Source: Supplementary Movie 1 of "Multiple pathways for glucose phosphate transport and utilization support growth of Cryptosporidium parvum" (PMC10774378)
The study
The authors examine how this intracellular gut parasite, which is thought to depend on glycolysis for energy, obtains and uses sugars. They tag or delete genes for putative glucose transporters and metabolic enzymes.

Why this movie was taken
To follow one putative glucose transporter, CpGT1, in a live parasite during merogony, the asexual multiplication cycle inside a host cell. Transgenic parasites carry mNeon fused to the C-terminus of CpGT1 (green) and mCherry in the parasite cytoplasm, driven by the parasite actin promoter (red). They were added to human HCT-8 intestinal cells, for which no label is described. Single panel, multi-colour epifluorescence, 63x oil objective, 37 °C. One image about every 10 min, from about 10 min before invasion to 12 h after; the printed clock runs from -9 to 720 min, with invasion as time zero. Some movie frames are repeats. Scale bar 5 µm.

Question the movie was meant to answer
How do the amount and position of the CpGT1 signal, and the parasite itself, change over time, if at all?

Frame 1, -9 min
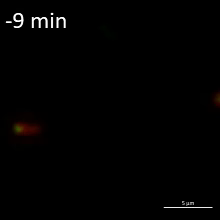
Cryptosporidium parvum is a parasite of gut epithelial cells. A motile sporozoite glides to a host cell, attaches by its apical end and becomes enclosed in a vacuole under the host's apical membrane, outside the host cytoplasm. There it rounds into a trophozoite, and in other work three rounds of nuclear division give eight merozoites in roughly 12 h. The parasite lacks a conventional TCA cycle and is thought to make its ATP mainly by glycolysis, so growth should require host sugar, perhaps taken up across the feeder organelle at the host interface. Sporozoites also carry amylopectin, a stored glucose polymer. CpGT1-mNeon will show when this putative transporter accumulates and where it sits; cytoplasmic mCherry outlines the parasite.

At -9 min the parasites are probably still extracellular sporozoites. One is a slender body about 3 µm long, filled with mCherry, and another lies partly outside the field. CpGT1 is already present before invasion, as a weak focus at one end of the slender parasite rather than around its whole surface. Without an apical or nuclear marker, I cannot say which pole that is. The HCT-8 cells are unlabelled and invisible, and the central area is empty, so the parasite to be followed may not have arrived.

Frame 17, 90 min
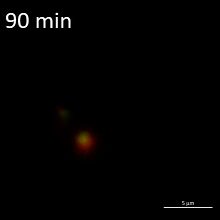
By 90 min the parasite has rounded from a slender sporozoite into a compact body just under 2 µm across, as expected when an invaded sporozoite becomes a trophozoite. The change starts early: it is already stubby at 0 min, looks elongated again at 20 min and slightly oval at 60 min, and is otherwise mostly round from 30-40 min. In other work invasion, with rounding, takes only about 5 min (PMC13419397), so the later oval shapes are probably tilt or slow settling inside the new vacuole. The body shifts about 3 µm between 10 and 20 min and then keeps moving by 1-2 µm in most 10 min steps; without visible host cells, I cannot separate parasite movement from host or stage movement.

CpGT1 remains a patch at one side rather than outlining the surface. Its apparent side varies, probably because the parasite tilts or focus changes, and its brightness fluctuates without a clear rise, so carried-over protein could account for it. A faint second body nearby at 90 min may be another, out-of-focus parasite. The slender sporozoite seen earlier, rather than a later arrival, is probably the one being followed.

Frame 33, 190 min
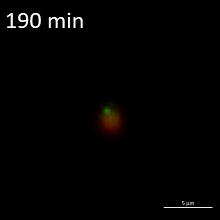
The trophozoite gathers CpGT1 at one pole and, by the end of this interval, appears to be adding more of it. At 90-110 min the transporter patch overlaps much of the mCherry-filled cytoplasm; by 120-130 min it sits toward the edge, and by 160-190 min it is a compact focus, under 1 µm, at the edge of the cytoplasm and partly beyond it. The focus stays on roughly the same side, favouring a real polar structure over random tilt. It could be a membrane compartment that excludes cytosol, perhaps at the feeder organelle, but without a host or organelle marker, that is a guess. A turn into side view or sharper focus could also produce the separation.

Total CpGT1 is flat to 150 min, slightly higher at 160-180 min and about doubled by 190 min, while mCherry stays level from 140 min. New synthesis is a plausible cause, although one strong frame could still be focus. A weak CpGT1 haze remains over the body. The mCherry-filled cytoplasm widens from about 1.9 to 2.3 µm, which fits growth but could include blur. The parasite shifts by up to about 2.5 µm in a step, back and forth, possibly carried by its host cell or the stage. The faint neighbour is gone by 100 min, so it was probably not a stable infection here.

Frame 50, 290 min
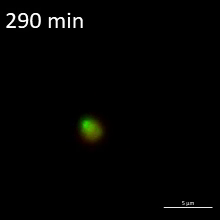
The trophozoite is steadily making more CpGT1: the transporter climbs throughout this interval instead of waiting for a late start. It is already about 40% higher at 220 min than at 190 min, nearly twofold by 240 min and about threefold by 280 min, before easing slightly at 290 min. mCherry stays level, so sharper focus alone is an unlikely cause. New synthesis outpacing turnover is the simplest explanation, and could prepare the parasite to import host sugar as stored amylopectin runs down, but neither sugar nor amylopectin is visible here.

The added CpGT1 strengthens the polar focus, which broadens from under 1 µm into a patch of about 1.4 µm reaching over the cytoplasm, and also the haze across the body. That haze could be protein in transit, since other work sees some perinuclear CpGT1 attributed to the secretory pathway (PMC13419397), or out-of-focus surface membrane. The greater overlap weakens my idea of a compartment lying beyond the cytosol. The pole swings by roughly 60-70° up to 260 min and then most of the way back, so the parasite probably turns with its patch attached. It remains a single body of about 2.5 µm, without clear growth or division; its nuclei are unlabelled.

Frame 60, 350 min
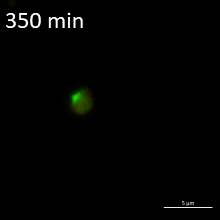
The trophozoite keeps its CpGT1 concentrated at one pole and stops visibly adding transporter. From 310 min the broad patch resolves into a narrow cap about 1 µm long, set obliquely along the parasite's edge, and it stays there through 350 min. A sharper body outline from 310 min points to a change of focus, so the cap need not mean new sorting. Its persistence on the same side still suggests a fixed membrane domain. In other work, tagged CpGT1 coincides with a marker of the feeder-organelle membrane (PMC13419397), so that is the likeliest identity, although nothing here marks it. This partly revives the edge compartment that I had discounted at 290 min because of overlap, which was probably blur.

Between 300 and 310 min mCherry and CpGT1 both fall by about 30%, which points to a shared optical cause. Afterwards they separate: CpGT1 fluctuates and ends about 20% below its 290 min level, while mCherry falls to about half. Bleaching or lower actin-promoter output could lower mCherry, so its loss does not show a gain in transporter. The parasite drifts about 3 µm but remains a single body about 2.5 µm across, without visible budding. In other work the nucleus stays single until about 8 h (PMC9015140), so it has probably not divided yet.

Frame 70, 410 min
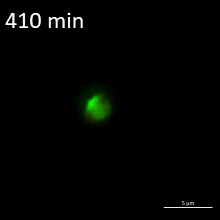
The parasite now enters a second phase of CpGT1 accumulation, in the body as well as at the pole. After the plateau up to 350 min, total transporter climbs about 2.4-fold by 390 min and remains about twice its 350 min level at 410 min. mCherry also rises, but by only about 40% to 380 min, and then falls below where it began. Better focus may therefore explain part of the gain but not most of it; synthesis or fusion-protein maturation is probably outpacing turnover. More transporter could raise sugar-uptake capacity before merozoites are built, but uptake is not measured.

The polar cap persists on the same side, looking broad at 370-390 min and narrower, just over 1 µm long, at 400-410 min, which is probably focus. The cap reaches the limit of the recorded brightness at 370-400 min, so its own gain is understated. CpGT1 is now strong through much of the body, yet mCherry-rich margins remain with little of it. That uneven pattern suggests internal membranes such as ER, or surface membrane seen face-on. A faint halo also appears beyond the cap from about 400 min and may be blur.

The parasite is perhaps slightly larger, about 2.5-3 µm, though brightness exaggerates its edge. It remains a single body with no resolved merozoites.

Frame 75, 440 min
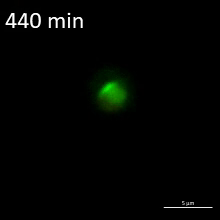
The trophozoite keeps the CpGT1 level it had reached, through a brief dimming that is probably optical. The transporter drops by about a third and blurs at 420 min, partly recovers by 430 min, and by 440 min is slightly brighter in total than at 410 min. mCherry halves at the same step and also partly recovers. A shared loss and regain this fast is unlikely for two different proteins; a passing focus change, with the cap smearing and then sharpening, explains it better. mCherry does not return fully, continuing the slower fall seen since 390 min, which could be bleaching or lower actin-promoter output.

The cap returns on the same side as a narrow band just over 1 µm long, supporting a stable membrane domain. A mCherry-rich margin away from the cap stays poor in CpGT1, so the transporter is still unevenly distributed, perhaps across internal membranes. Beyond the cap, a faint CpGT1 halo is now wider on that side than elsewhere. The parasite drifts about 2 µm and now looks rounder, nearly 3 µm across, consistent with slow growth, but no merozoites are resolved.

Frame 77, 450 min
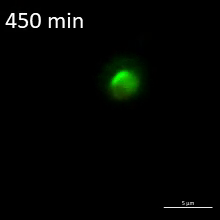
The parasite still holds most of its CpGT1 at the same pole, and that domain now looks brighter and longer, a curved cap of nearly 2 µm that follows the cell's edge. The curve fits a membrane at or just under the surface better than a round internal vesicle. Total CpGT1 rises by nearly 30%, but mCherry rises by about a quarter in the same step, so a shared optical change probably explains much of it. The halo beyond the cap roughly doubles, however, and keeps an almost even brightness out to about 1.5 µm from the cap. Sharper focus alone should shrink a halo, so some added transporter is possible, but one 10 min step is no larger than the earlier focus swings.

The mCherry-filled region away from the cap stays poor in CpGT1, now with a clearer boundary. The transporter is therefore not spread evenly through the parasite. That region could be cytoplasm with few CpGT1-bearing membranes, or could include nuclei if mCherry enters them; neither is marked.

The parasite moves just under 2 µm without turning, probably carried by host or stage. It remains one rounded body about 3 µm across, with no resolved merozoites.

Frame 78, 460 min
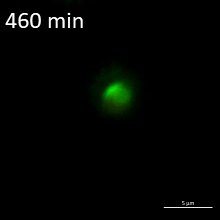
The parasite keeps the same polarity and shows no new biological step. CpGT1 still forms an oblique cap on the same side, fills much of the body more weakly, and remains sparse in the mCherry-rich region opposite. That layout survives a shift of about 1.5 µm without rotation, which supports a membrane domain fixed within the parasite while its host cell or the stage probably moves.

The cap and body dim, their edges soften, and mCherry falls by nearly 30%. Loss of focus explains this better than rapid transporter breakdown. Total CpGT1 falls less and stays about a tenth above its 440 min level, so part of the extra brightness at 450 min may be new protein, though a step this small is within the focus swings. The faint halo still extends furthest beyond the cap and contains little detectable mCherry. Its light does not fade smoothly from the cap but stays nearly level and then ends about 2 µm away, so simple blur fits it poorly. CpGT1 in membrane outside this focal plane, or at the host interface, is possible, but nothing here identifies it.

The parasite remains one rounded body about 3 µm across, with no resolved merozoites. In other work the first nuclear division comes at about 8 h (PMC9015140), so it could be near, but nuclei are unlabelled.

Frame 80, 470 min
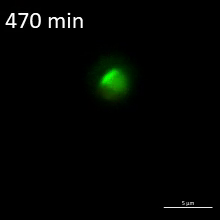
The parasite keeps its CpGT1 domain on the same side. The cap's return to a bright, sharp-edged band about 2 µm long, much as at 450 min, fits the earlier view that the dimming at 460 min was loss of focus. CpGT1 in the body brightens with it, so this step alone does not show new synthesis.

The sharper view adds shape: the cap now runs nearly straight, and the parasite looks flattened along it while the rest stays rounded. That weakens my emphasis at 450 min on a curved cap. A flattened, transporter-rich face could be where the parasite sits against its host cell at the feeder organelle, a plausible site for sugar uptake, but neither host nor organelle is labelled and a slight tilt could also straighten the band.

The mCherry-rich region stays poor in CpGT1. The parasite shifts about 1.5 µm without clear rotation and remains one body about 3 µm across, with no resolved merozoites.

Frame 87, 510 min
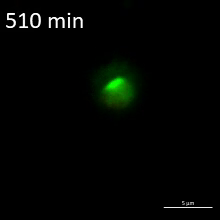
The parasite keeps its CpGT1 cap at full strength while the transporter in its body is slightly weaker, with no clear gain in total. The cap and body dim together at 480-490 min and recover by 500-510 min, as a focus change would do. At 510 min the cap is as long as at 470 min, just under 2 µm, and the total is only about 5% higher, whereas CpGT1 in the body is about a tenth dimmer. Mature transporter persisting at the cap while the body pool turns over or moves to it would produce this. A focal plane better centred on the cap could mimic it, and the cap is at the limit of the recorded brightness, so I cannot say that it concentrated further. In other work the feeder membrane grows sideways with the parasite (PMC13419397), but this interval shows no lengthening.

The cap tilts by roughly 10-15° and the mCherry-rich region stays opposite it, so the parasite probably turned slightly as a unit. That region's boundary, crisp at 470 min, has blurred, with weak CpGT1 now reaching into it, so I would not treat it as a fixed compartment. The parasite is perhaps slightly larger, about 3 µm across, and remains one body with no resolved merozoites.

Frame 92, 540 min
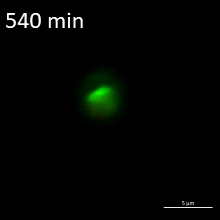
The parasite keeps its single polar CpGT1 domain and adds no transporter to it. The cap stays bright at 520 min, then softens and dims slightly by 530-540 min without lengthening, at just under 2 µm throughout, while CpGT1 in the body also falls by about a tenth. Net transfer from cap to body, or from body to cap, is therefore unlikely. A small loss of focus or a tilt is the simplest cause, though slower synthesis could also give a mild fall in both pools.

The cap steepens by roughly 10° and then swings back past its starting angle, with the mCherry-rich region still roughly opposite. The parasite probably rocks as a unit, perhaps carried with its host cell, as it shifts about 2.5 µm in all. At 9 h its nuclei may be dividing, since other work puts the first division at about 8 h and the others about an hour apart (PMC9015140), but it remains one body about 3 µm across, and neither the cap nor the cytoplasm has split into units that would suggest budding merozoites.

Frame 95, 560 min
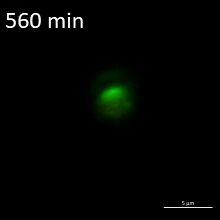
The parasite keeps its CpGT1 cap, but the signal from the whole cell is fading gently. By 550 min the cap and the body have each lost about a tenth of their CpGT1, and by 560 min both have lost a little more, as the cap softens. mCherry falls by about a tenth over the same 20 min. A shared, even decline in two proteins and in both CpGT1 pools points to focus, depth or bleaching better than to loss of one transporter pool. Slower CpGT1 synthesis could contribute, but these two frames cannot separate it.

mCherry shows more evenly through the body, and the mCherry-rich region opposite the cap has largely lost its boundary. This supports continuous cytoplasm with varying CpGT1 overlap rather than a separate compartment. Slight mottling and a faint bump on one flank at 560 min could hint at internal reorganisation, but both are near noise. Beyond the cap, the halo now forms a faint separate zone, slightly brighter about 1.5 µm out than next to the cap, which blur from the cap would not produce. The parasite moves about 1.5 µm, mostly after 550 min, and remains one body about 3 µm across without resolved merozoites.

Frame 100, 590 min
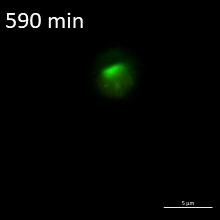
The parasite has restored its sharp CpGT1 cap, shows the transporter inside the body as small spots rather than an even haze, and begins to regain mCherry. The cap re-forms by 570 min as a straight band whose bright core is just under 2 µm long, and holds, so its dimming at 560 min was probably focus. The CpGT1 haze in the body stays low with the cap sharp, giving modest support to a real fall in that pool. mCherry rises by about 60% from 560 to 590 min while total CpGT1 hardly changes. Focus alone should raise both, so actin-promoter output may be increasing, though the signal is still faint.

At 580 min two faint spots and a streak lie along one flank; by 590 min spots lie nearer the middle and on the opposite side. They could be transport vesicles, ER patches or, as a guess, early transporter pools for forming merozoites. They are weak, and moving spots cannot be told from different ones coming into focus.

The dome-shaped halo, reaching about 2 µm beyond the cap, persists with sharp focus, which further weakens a blur explanation. The parasite, now perhaps 3.5 µm across, shifts about 2.5 µm without clear rotation; no merozoites are resolved.

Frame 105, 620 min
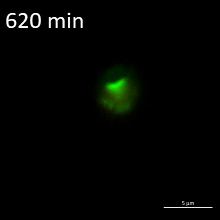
The parasite changes in two ways as it probably enters the budding phase: its mCherry jumps, and its CpGT1 is rearranged at the pole and within the body. mCherry nearly doubles between 590 and 600 min and stays high to 620 min, while total CpGT1 changes by no more than about 15%. Higher actin-promoter output before motile daughters form could explain this, but so abrupt a step could also include a change in imaging, which nothing here excludes. In other work all eight nuclei are present by about 10 h and budding follows (PMC9015140), which fits the timing.

The cap, straight at 590 min, bends progressively through 600 and 610 min into a shallow V by 620 min, its middle dipping toward the cytoplasm while its core stays just under 2 µm long. A consistent bend over three frames is more than flicker. It could be an infolding transporter-rich membrane, plausible for a feeder organelle, though a tilt revealing a curved sheet would look similar.

The spots of 590 min blend into an even haze by 600-610 min. At 620 min CpGT1 gathers into two or three blurred patches on the side opposite the cap, with mCherry-richer cytoplasm between. These might be transporter pools for future merozoites, but one frame cannot show that, and no merozoites are resolved.

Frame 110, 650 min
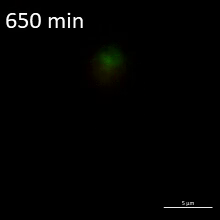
The parasite keeps CpGT1 unevenly distributed within its body until at least 640 min, then nearly disappears from view at 650 min. At 630 and 640 min the transporter still lies in blurred patches and streaks opposite the cap, with mCherry-richer gaps between them. Three successive frames make real internal reorganisation more likely than I allowed at 620 min. Nuclear division is usually complete by this age in other work (PMC9015140), so the patches could be ER or membrane gathering around eight nuclei or budding merozoites, but they change shape and none has a merozoite outline. mCherry rises by a further quarter by 630 min and holds at 640 min even as CpGT1 dims, so it is still gaining relative to the transporter.

The cap keeps its bend at 630 min, thickens and softens by 640 min, and is only a diffuse patch at 650 min. mCherry halves and CpGT1 falls by about two thirds in that last step, yet CpGT1 stays biased to the same pole as the parasite shifts about 2.5 µm. A move out of focus, perhaps with its host cell, explains this best. Lysis or egress is possible near 11 h, since egress in other work averages about 12.6 h (PMC9015140), but no separate merozoites appear. The dimming therefore does not show CpGT1 loss.

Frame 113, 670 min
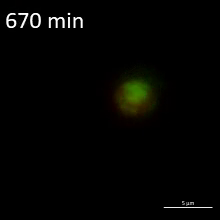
The parasite is still one intact body at 670 min, with CpGT1 still biased to its established pole, so it had neither lysed nor released merozoites at 650 min. It stays dim at 660 min, and by 670 min CpGT1 is back to its 640 min level. Moving out of and back toward focus explains this far better than losing and remaking the protein within 20 min. mCherry does more than return: it is about twice its 640 min level, so the rise that began near 600 min has probably continued. Parasite actin-promoter output may be climbing as merozoites form, although only mCherry itself is seen.

CpGT1 now forms a broad, rounded patch about 2 µm across, lying over the cytoplasm with mCherry-richer margins around its sides and far end. That width matches the earlier band's length, so the band may be a disc of membrane previously seen edge-on and now tilted toward us. A disc would suit a feeder organelle, but remaining blur could also round the patch. Weak CpGT1 persists opposite it, without merozoite outlines.

The parasite shifts about 2.5 µm, then about 4.5 µm, its largest recent move, probably with its host cell or the stage. Its apparent 4 µm width is inflated by blur.

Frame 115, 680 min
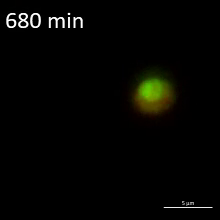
The parasite still holds CpGT1 in a single polar domain, now seen clearly enough to support the disc I proposed at 670 min, while its mCherry reaches a new high. Both signals gain about half between 670 and 680 min, so better focus probably accounts for most of that step. Over a longer span they differ: CpGT1 is only slightly above its 600-630 min level, whereas mCherry is about three times as strong. The parasite has therefore probably accumulated cytoplasmic mCherry since then, as rising actin-promoter output before merozoite release would produce.

The transporter patch stays round, about 2 µm across, and gains a sharper edge instead of narrowing back to a band, which makes blur a weaker explanation for its shape. Within it, CpGT1 is strongest in a zone about 1 µm wide along one side, with a weaker centre and a faint rim on the other. A tilted disc or shallow cup, perhaps the infolded membrane suggested by the V at 620 min, would give this pattern if one side lay deeper in focus. Transporter pooling around early merozoites is possible, but one frame cannot show it.

mCherry-filled cytoplasm with weaker CpGT1 surrounds the patch on its sides and opposite the pole. The parasite shifts about 2 µm and remains one body, about 4 µm across, with no resolved merozoites.

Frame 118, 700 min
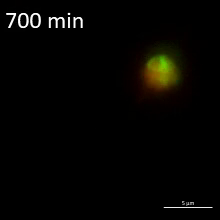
The parasite breaks up the even CpGT1 patch, giving the first hint that its transporter-bearing membranes partition the cytoplasm. At 690 min CpGT1 is still a compact polar patch, brighter and sharper with small spots along the side already strongest at 680 min. By 700 min that side keeps only a thin rim, enclosing an mCherry-rich pocket about 1 µm across, and the strongest CpGT1 is a streak on the pocket's other side. CpGT1 also extends from the streak down one half of the body, leaving the other half mCherry-rich. mCherry gains another 30% by 690 min and stays high at 700 min as CpGT1 drops by a fifth, so cytoplasmic mCherry is still gaining on the transporter.

Membrane enclosing a forming merozoite could frame a pocket like this, and 11-12 h is the right time. A tilted cup with its near wall out of focus would look similar, and the parasite's shift of about 2.5 µm, almost all after 690 min, makes a tilt likely. The internal pattern fits a flat disc less well than I suggested at 680 min. At 700 min a very faint mCherry haze extends from the end away from the CpGT1-rich pole; it could be the first material leaving, but it is too weak to call. The parasite remains one body, slightly under 4 µm across, with no clear release or complete merozoite outline.

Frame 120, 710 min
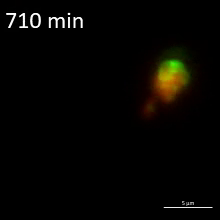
The parasite is probably starting to release merozoites, the first clear sign that merogony is ending. A separate mCherry-filled body, roughly 1.5-2 µm long and dim, now lies just beyond the end opposite the CpGT1 cap, in the direction of the faint haze of 700 min. The main body has lengthened toward it, to about 4.5 µm, with a tapered, lobed end that could be further merozoites packed together. In other work egress averages about 12.6 h after invasion (PMC9015140), so the age is right. Leaving opposite the cap fits the cap sitting at the host interface and merozoites leaving on the lumen side, though neither surface is labelled. A cytoplasmic bleb from a breaking parasite, or another parasite drifting in, remains possible from one frame.

Most CpGT1 stays behind in a bright polar cap, while the small body carries only a faint focus on the side nearer the parent. It may thus inherit some transporter, as the sporozoite did. An oval partly bounded by CpGT1 still lies beside the cap, though its rim is now strongest along its far edge instead of around the pocket of 700 min. It may be the same unit turned, and possibly a merozoite, or simply another view of folded membrane.

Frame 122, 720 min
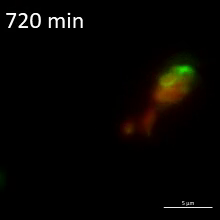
The parasite now looks well into merozoite release: two small mCherry-filled bodies lie beyond the end opposite the CpGT1 cap, where there was one at 710 min. One is slender, nearly 3 µm long and close to the parent; the other looks rounded, perhaps a merozoite seen end-on, about 4 µm away. A second, elongated body makes a chance bleb or drifting parasite less likely. The parent's tapered lobe is gone, as if a merozoite had left it, although a turn could also hide it.

Each small body carries a faint CpGT1 focus, at the far tip of the slender one. This resembles the sporozoite's single focus and strengthens the idea that daughters receive some transporter, inherited or newly made.

Most CpGT1 stays in the parent's compact cap, fitting a feeder-organelle membrane left with the residual body. Inside the parent, a curved CpGT1 line partly rims an oval about 1.5 µm across, possibly an unreleased merozoite. Full release, and a count of eight, are not shown.

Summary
*C. parvum* invades a gut cell, grows in an apical vacuole and, in other work, makes eight merozoites in about 12 h, probably fuelled mainly by glycolysis. Here the sporozoite (-9 min), with a faint CpGT1 focus at one end, becomes a mostly round trophozoite by about 40 min; entry itself is not resolved. CpGT1 is low until about 150 min, climbs from 160-190 min to about 280 min, rises again from 360 to 390 min, and levels off by about 500 min. It collects at one pole while a weaker pool fills the body, and the cap reaches nearly 2 µm as the parasite grows from about 2 to 3-4 µm across. In other work tagged CpGT1 lies on the feeder-organelle membrane (PMC13419397), which fits this cap, although no marker proves it here. mCherry falls during mid-growth, then climbs more than tenfold from about 570 to 710 min. Internal CpGT1 looks patchy from 620 min. The near-disappearance at 650 min was probably focus, because the same body returns by 670 min. At 710-720 min small mCherry-filled bodies appear opposite the cap, probably released merozoites, while most CpGT1 stays behind.

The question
The movie answers partly. CpGT1 is present before invasion, weak at first, then increases clearly during trophozoite growth: about threefold from 190 to 280 min and further by 390 and 510 min, to more than ten times the level of the first two hours on this uncalibrated scale. Its position changes from a small focus to a lasting polar cap with a weaker body pool (510 min), and at 720 min it remains mainly in the parent. The parasite rounds, enlarges and probably begins releasing merozoites (710-720 min). One parasite, shifting focus (420, 650 min), cap brightness at the recording limit (370-400, 500-520 min) and no calibrated intensities leave the smaller rises and falls uncertain. Nuclei go unseen, eight merozoites are not counted, and sugar uptake is not measured.

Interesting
First, the probable merozoites emerge opposite the cap and carry only faint CpGT1 foci. The cap may be a feeder-organelle domain discarded with the residual body, so each new infection must rebuild it. Confidence is moderate for the asymmetry and low for the cause. Faster confocal imaging with a feeder-organelle marker, following merozoites into new hosts, would test it.

Second, mCherry and CpGT1 follow different programmes. mCherry falls three- to fourfold from 290 min to 420-560 min while CpGT1 rises, then nearly doubles at 600 min and reaches several times its early level at 690-720 min, while CpGT1 shows no comparable rise. Actin-promoter output may rise as motile merozoites form; bleaching could explain the fall but not the rise, and an unreported imaging change could explain part of the sudden step at 600 min. Confidence is moderate for the rise and low for the cause. Z-stacks at fixed exposure and timed actin-transcript measurements would test it.

Third, a CpGT1 halo appears beyond the cap at about 400-450 min, stays nearly even and ends about 2 µm out, persists when the cap is sharp (510, 590 min) and contains little mCherry. Simple blur should fade smoothly, so it could be transporter-rich membrane outside the focal plane or at the host interface. Confidence is low. Immuno-electron microscopy or expansion microscopy with host and vacuole markers would decide.

